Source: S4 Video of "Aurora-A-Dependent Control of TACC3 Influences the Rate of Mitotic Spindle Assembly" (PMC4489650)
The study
TACC3 binds microtubules and is phosphorylated by the mitotic kinase Aurora-A. The authors edited both copies of the Tacc3 gene in the chicken B cell line DT40, either changing single residues or removing a region, and compared mitosis in these lines with wild type.

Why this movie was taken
It is one of four example movies of living cells in mitosis (one wild type, three mutant). This cell is from the DEL line, in which exons 5–9 are deleted (amino acids 486–701), removing the clathrin interaction domain and the Aurora-A phosphorylation site in it; the ch-TOG-binding part is kept. The single grey channel is GFP-tubulin, which reports microtubules plus unassembled tubulin in the cytoplasm; DNA is not labelled. Spinning-disc confocal, one frame every 3 min, 33 frames in the file. One panel; no clock or scale bar is visible in the first and last frames, and the scale is not stated.

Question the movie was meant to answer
How are microtubules arranged over time as a cell with this TACC3 deletion goes through mitosis?

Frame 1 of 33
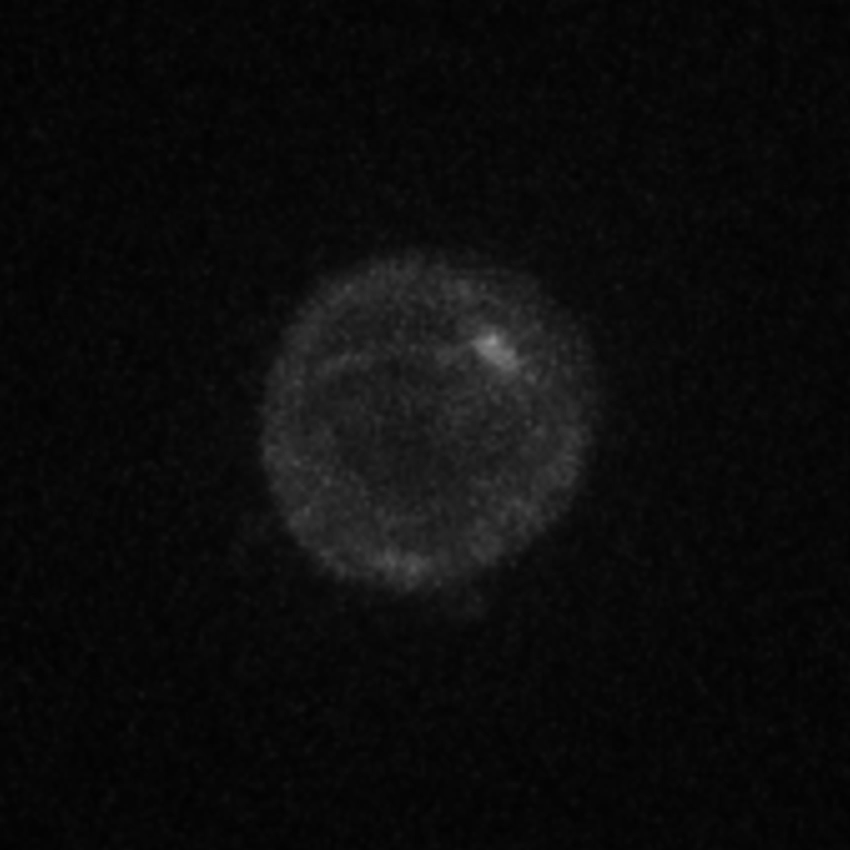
This DT40 B cell is about to build a spindle, and appears to be in late G2 or prophase. GFP-tubulin fills the cytoplasm but is dimmer across a large, rounded central region, most likely the nucleus with its envelope still keeping tubulin out. At the nuclear margin, microtubules are concentrated in one short, elongated focus, which probably marks the centrosomes; its length could mean a duplicated pair lying close together, though two poles are not resolved. A weaker patch at the opposite cell edge could be cytoplasmic tubulin or a second, out-of-focus aster.

Normally, as mitosis starts, maturing centrosomes nucleate more microtubules and move apart, the envelope breaks down, and a bipolar spindle captures and aligns the chromosomes before anaphase. In other vertebrate cells, Aurora-A phosphorylates TACC3 so that it binds clathrin and, with ch-TOG, loads onto the spindle, where the complex is thought to crosslink and stabilise kinetochore-fibre microtubules. This cell's TACC3 lacks the clathrin-binding region and its phosphorylation site but can still bind ch-TOG, so the movie asks how well a spindle forms, holds together and progresses without that link. With DNA unlabelled, chromosome behaviour must be inferred from the microtubules.

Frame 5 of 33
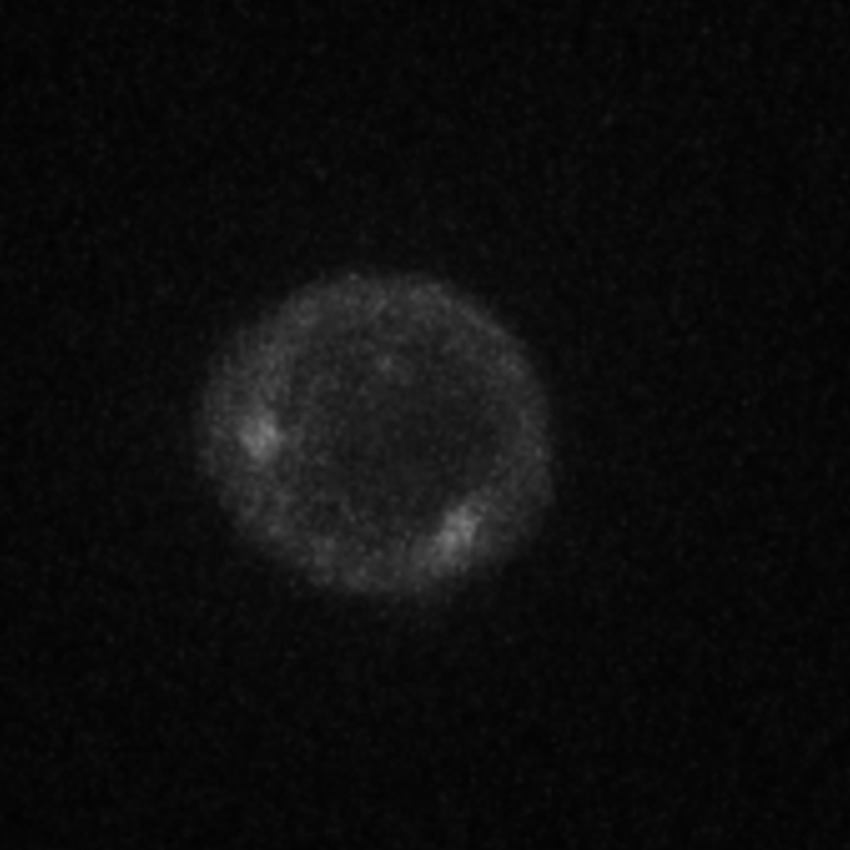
The cell has reached the two-pole stage of prophase: two centrosomal asters now sit at the margin of the nucleus, well apart though not yet directly opposite each other. The nucleus still excludes GFP-tubulin, so the envelope is probably intact and spindle assembly has not begun. Over the first 9 minutes one focus dominated; a weaker one then appeared over the nuclear region, and at 12 minutes both were clear, farther apart and on different sides of the cell. This fits a duplicated pair moving apart around the nucleus, which in other vertebrate cells is driven mainly by the kinesin Eg5 sliding antiparallel microtubules, with dynein helping to tether and position the centrosomes (PMC7262599). However, the faint focus over the nucleus shows that the second aster was already some way from the first but out of the optical plane, and the large shift of both asters in 3 minutes suggests that this suspension cell also rolled, so the speed of separation cannot be read.

The weak patch at the far edge in the first frame did not persist there, leaving its identity open. Both asters are compact and similar in strength, so in this cell two microtubule-nucleating poles form without TACC3's clathrin-binding region. The link's proposed role, at kinetochore fibres, is not yet tested.

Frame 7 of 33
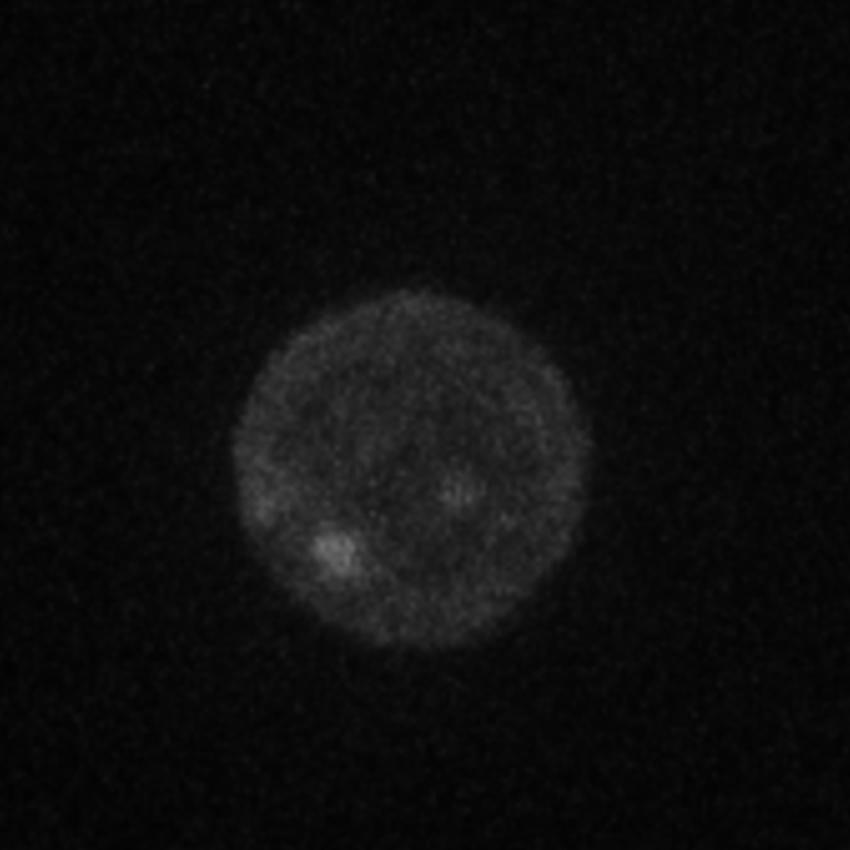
The cell still appears to be in prophase: its centrosomal asters are changing position around the nucleus and no spindle has formed. Over these 6 minutes the two clearest asters come closer together in projection, first as a strong one and a weaker one at the nuclear margin, then as one at the margin and a faint focus over the nuclear region. That focus probably lies above or below the nucleus, so the shorter spacing most likely reflects tilting or rolling of this suspension cell rather than the poles collapsing together. Real inward movement cannot be excluded. A weak patch at the nearby cell edge also makes it uncertain which aster is which.

The nuclear region now excludes GFP-tubulin less distinctly. Tubulin could be starting to enter as the envelope becomes leaky, but a different plane through the nucleus would look similar, so breakdown is not established. With no microtubule bundles visible between the asters, the role of TACC3's missing region at kinetochore fibres remains untested.

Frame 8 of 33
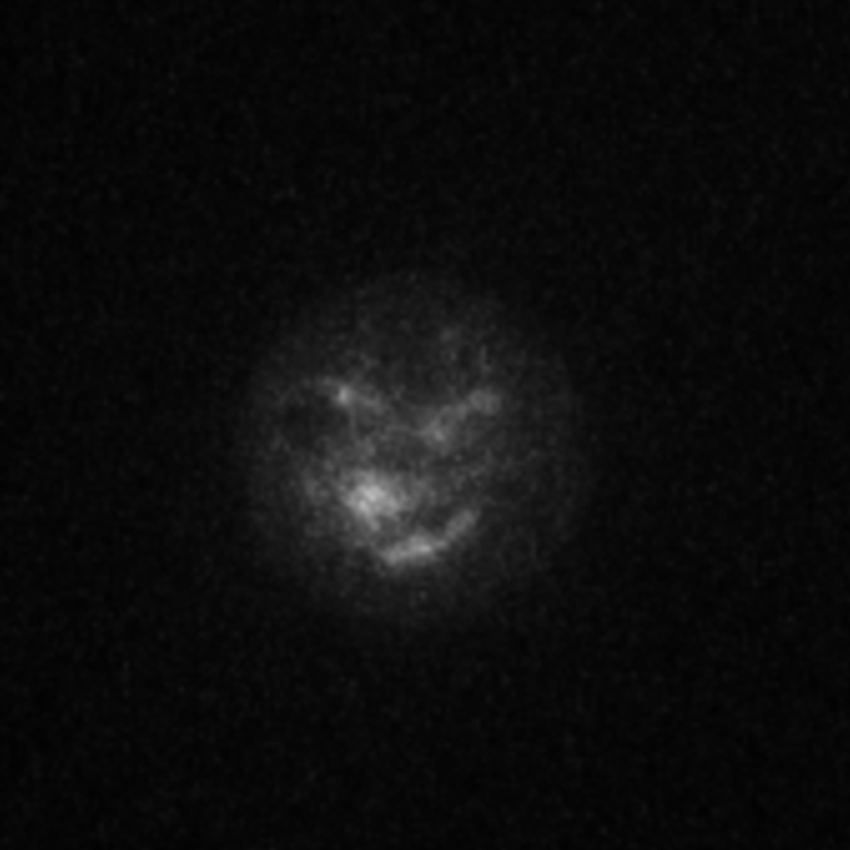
The cell has entered prometaphase: within 3 minutes the nuclear envelope has almost certainly broken down, because microtubules now run through the region that excluded GFP-tubulin. They have not formed a bipolar array. One broad focus, probably a centrosome, lies beside a curved bundle, while separate strands with brighter knots cross the other side of the former nucleus. The dark gaps between them may be chromosomes, which are unlabelled.

The surrounding cytoplasm has dimmed sharply, as expected if free tubulin is being drawn into polymer and concentrated around the chromosomes, though a focus shift could contribute. The scattered bundles could be microtubules nucleated near chromosomes, as the Ran and augmin pathways do in other vertebrate cells, or centrosomal microtubules passing through the plane; the second centrosome is not identifiable.

So rapid microtubule assembly does not need TACC3's missing region. Early prometaphase arrays can be irregular in normal cells, so whether this one resolves into two poles matters more than its present disorder.

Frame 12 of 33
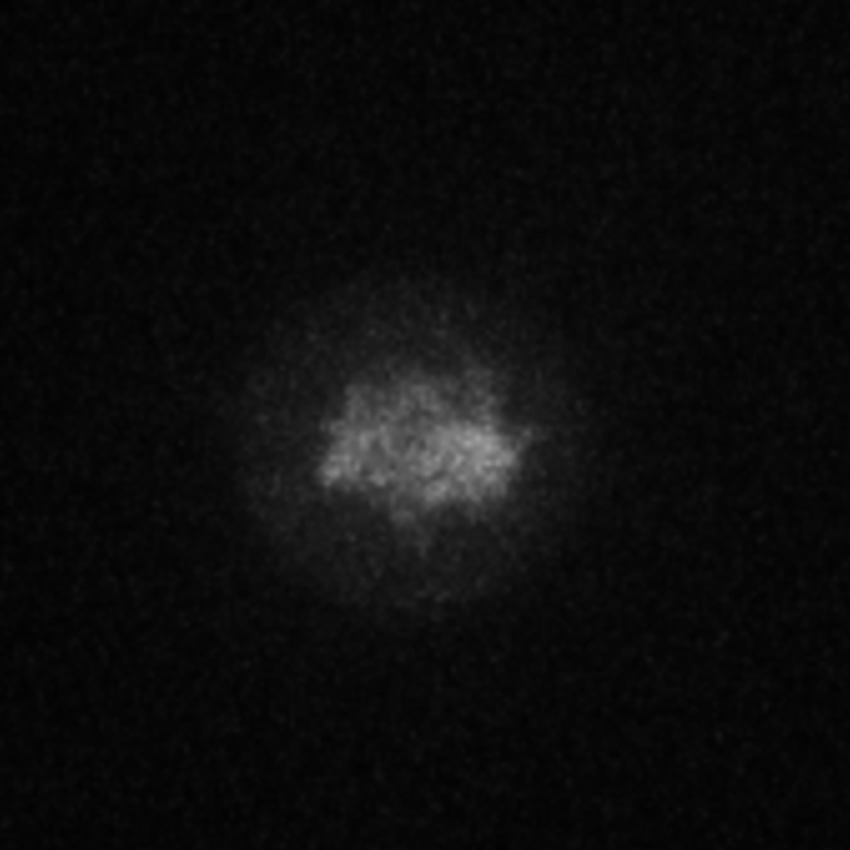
The cell gathers its scattered microtubules into one compact spindle-like array, but over these 12 minutes it does not settle into a spindle with two clearly focused poles. Within 3 minutes of the disordered stage, the strands had joined into an almost bipolar array: one sharp, tubulin-rich pole faced a broader, weaker side, with bundles arching around dark spaces that chromosomes may occupy. That asymmetry persisted as the array filled in. The array then became a dense, irregular mass, and is now broad with several blunt corners and no obvious midzone or single axis.

Bundling and motor-driven gathering of microtubules therefore still work without TACC3's missing region. Poor pole focusing or weakly crosslinked kinetochore fibres could explain the loss of order, consistent with the missing clathrin link. But this suspension cell may have rolled, so a tilted or end-on view of a bipolar spindle could look similar. No separation into two half-spindles is visible, so the cell probably remains in prometaphase.

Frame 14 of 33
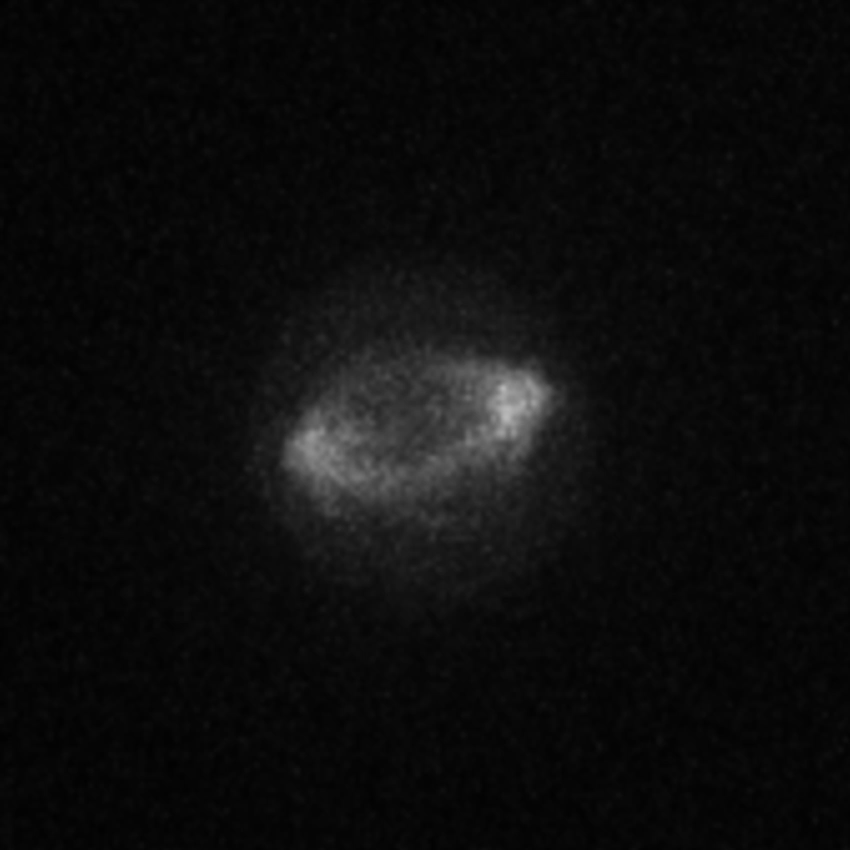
The cell now has a clearly bipolar spindle. Within 3 minutes the dense mass gave way to two broad pole regions, one stronger, with a thin bundle between them. By 6 minutes the poles are tighter and more alike, and microtubule bundles arch between them. Motors of the dynein and Eg5 types probably focus and push apart the poles, but a tilted spindle rolling into the optical plane would also produce this change and the roughly one-fifth increase in length. The blunt mass at 33 minutes was therefore a passing state or viewing angle, not lasting pole failure.

The spindle's interior is dim, with tubulin concentrated at the poles and outer bundles. Chromosomes spread along the axis could occupy that space, or kinetochore fibres there may be sparse, as losing the clathrin link might cause; this section cannot distinguish them. The cell stays round and no midzone is visible, so late prometaphase or metaphase fits better than anaphase.

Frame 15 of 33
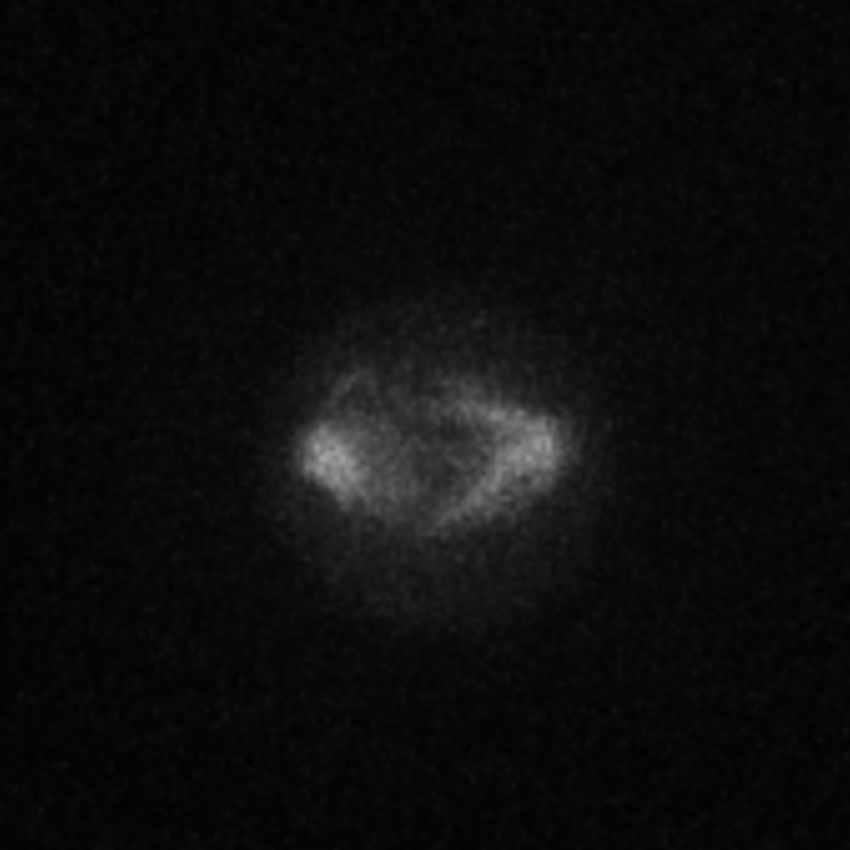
The cell keeps its bipolar spindle but does not elongate it: the poles stay about as far apart as 3 minutes ago, which argues against anaphase B. The axis swings slightly, either by spindle rotation or by rolling of the whole cell.

The two halves now differ. At one pole, microtubules fan into two thick bundles that diverge toward the equator, enclosing a dim space. The opposite pole is compact, with weaker bundles and a faint, curved strand splaying out to one side. The bundle that linked the poles along one flank is now interrupted near the middle. Chromosomes gathering at the equator could leave such a gap between half-spindles, but no straight plate-like band is clear, so alignment is unproven.

Poorly crosslinked kinetochore fibres, as expected without the clathrin link, could splay and bow like this. A slightly tilted section through a normal spindle could also make its halves look unequal. Late prometaphase or metaphase remains the best fit, about 21 minutes after envelope breakdown.

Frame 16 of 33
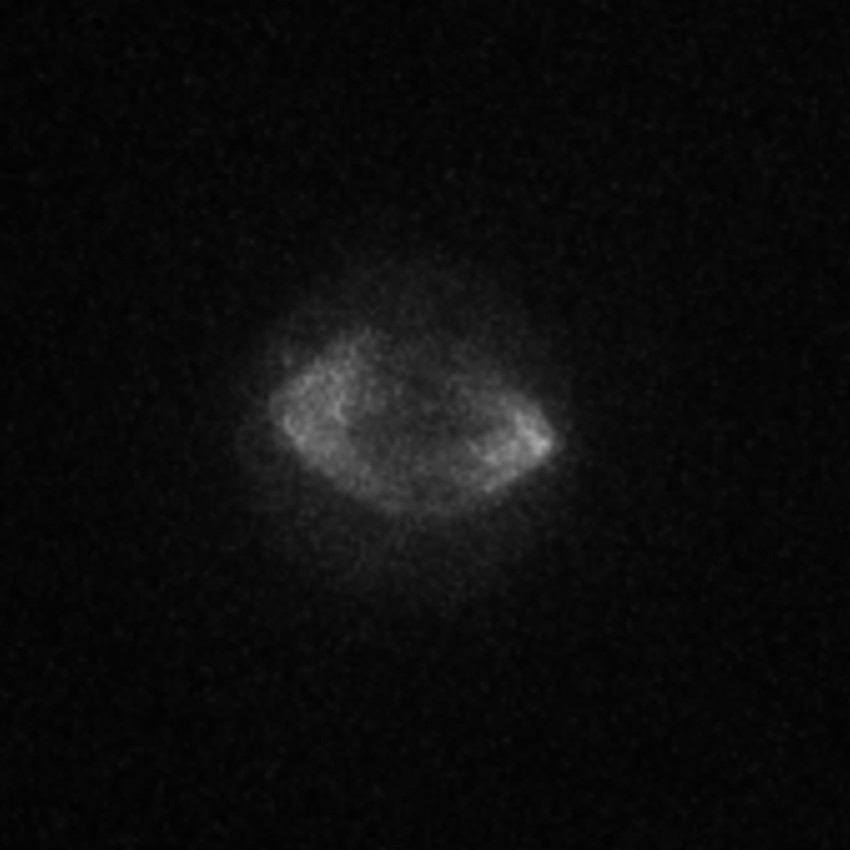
The spindle stays bipolar, but its halves swap character within 3 minutes. The pole that fanned into two thick bundles is now drawn to a sharp tip, while the formerly compact pole spreads into a broad, blunt crescent of microtubules, including the side where the faint strand had splayed. Such a quick reversal weakens the earlier suggestion that one half-spindle was poorly built. The section may instead be cutting the two poles at different depths as the spindle rocks, though dynein-dependent pole focusing could also be unstable here.

One flank again carries a continuous, outward-bowed bundle between the poles, so its interruption did not mark separating half-spindles. The opposite flank remains open near the equator. The poles lie roughly a tenth farther apart, but with no midzone or furrow this is more likely tilt or spindle adjustment than anaphase B. About 24 minutes after envelope breakdown, the interior remains dim, so neither chromosome alignment nor sparse kinetochore fibres, the defect expected without the clathrin link, can be established.

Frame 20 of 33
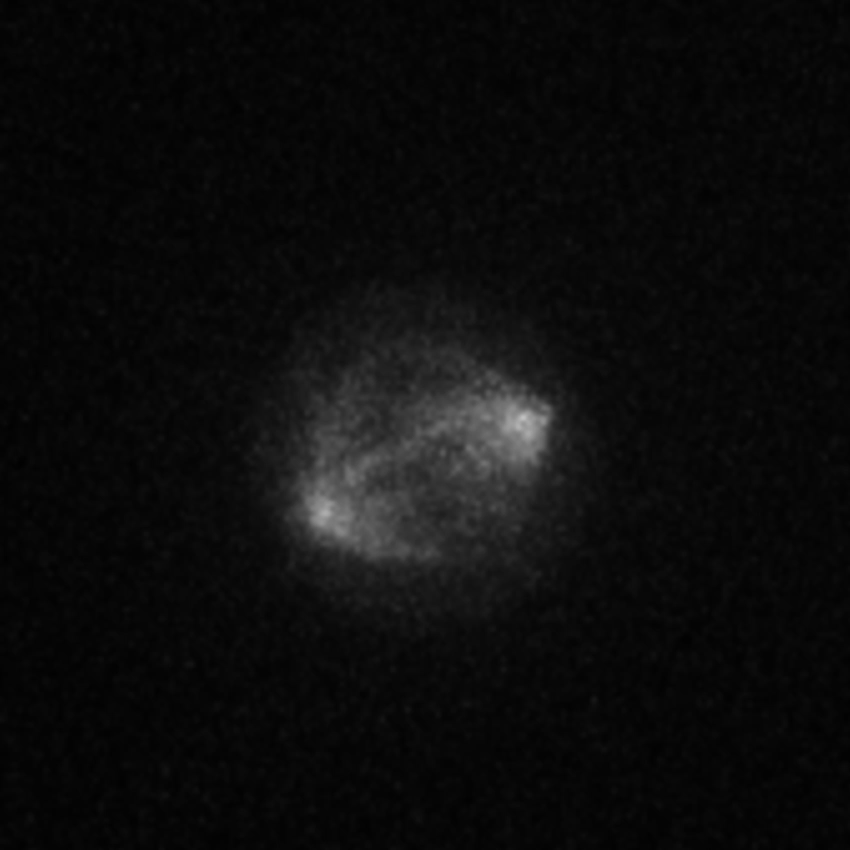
The cell holds a bipolar spindle but still does not enter anaphase, now about 33 minutes after envelope breakdown; one frame is shown twice, so this interval probably spans 9 minutes, not 12. The poles draw about a tenth closer together in projection within 3 minutes, stay there, then return to nearly their earlier spacing. The earlier slight lengthening was therefore not anaphase B. The axis swings almost 30° one way, then back and past its starting angle, probably through astral microtubules and cortical dynein or rolling of the whole cell.

Microtubules inside the spindle change more than the poles do. Arms splay from both poles around a bent connecting bundle; later, one pole sends a thick bundle inward that fades near the centre, and now a bowed bundle spans both poles. The interior is thus not consistently empty, as the earlier dim sections suggested. The fading bundle could be a kinetochore fibre ending at a chromosome, or one leaving the plane.

Unattached or misaligned chromosomes could be keeping the spindle checkpoint active. Loose, shifting bundles fit weak crosslinking without the clathrin link, but changing section angle remains an alternative, and delay needs wild-type timing.

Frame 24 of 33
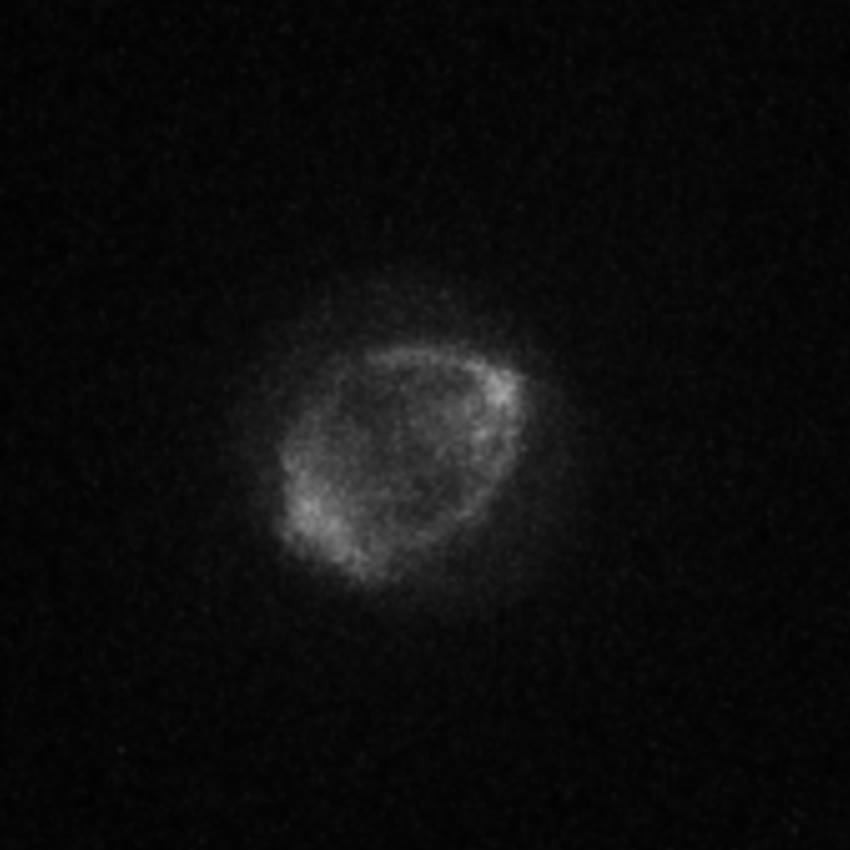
The cell is still held before anaphase, now about 45 minutes after envelope breakdown. Its poles keep nearly the same spacing, within about a tenth, and there is no midzone or furrow. The spindle axis again rocks, swinging about 15° one way and then about 20° back within two 3-minute steps, so spindle or whole-cell rotation continues without elongation.

Microtubules now run mainly around the outside. Separate arms from both poles give way to bowed bundles that almost close into a ring, and the spindle, briefly narrower, ends wide and rounded. A bundle reaching inward from one pole is short-lived. That pole ends as a broad, blunt patch while the other stays tighter, though both were compact 3 minutes earlier, so depth or loosening focus could explain it.

Chromosomes probably fill much of the dim interior, pushing bundles outward. Sparse or weak kinetochore fibres without the clathrin link would look similar, but the wild-type example's spindle can look just as dim inside, so this is weak evidence for a defect. Persistent checkpoint signalling is the likeliest brake, but chromosome attachment cannot be seen here.

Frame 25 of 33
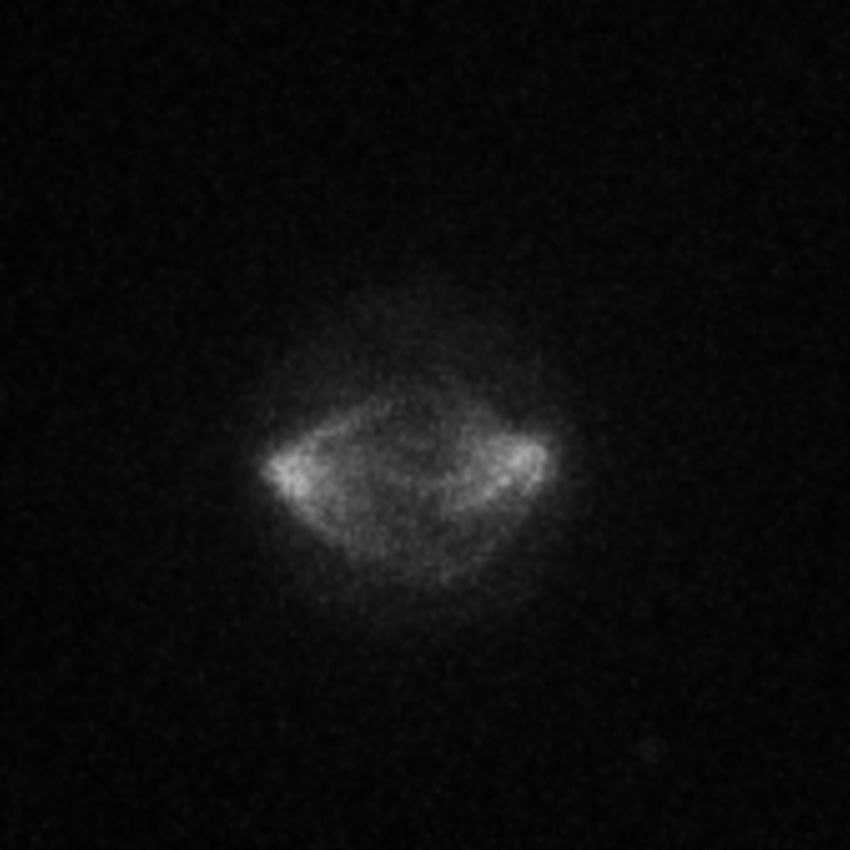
The cell pulls its spindle back into a more metaphase-like, tapered form but still does not enter anaphase, about 48 minutes after envelope breakdown. The pole that had spread into a broad patch is compact again within 3 minutes, so its bluntness was not lasting loss of focus. Dynein-dependent refocusing or a different depth of section could explain this. The axis swings almost 30°, again by spindle or whole-cell rotation, while the poles end less than a tenth farther apart, too little to indicate anaphase B.

Microtubules now fill more of each half-spindle. One pole sends a thick wedge inward that fades near the equator, and the other a fainter fan, leaving a dim region between them that chromosomes may occupy. Kinetochore fibres could therefore form without the clathrin link, though they cannot be told from other spindle microtubules. The halves remain unequal and the outer bundles still bow, so order is only partly regained. With no midzone or furrow, checkpoint signalling remains the likeliest brake.

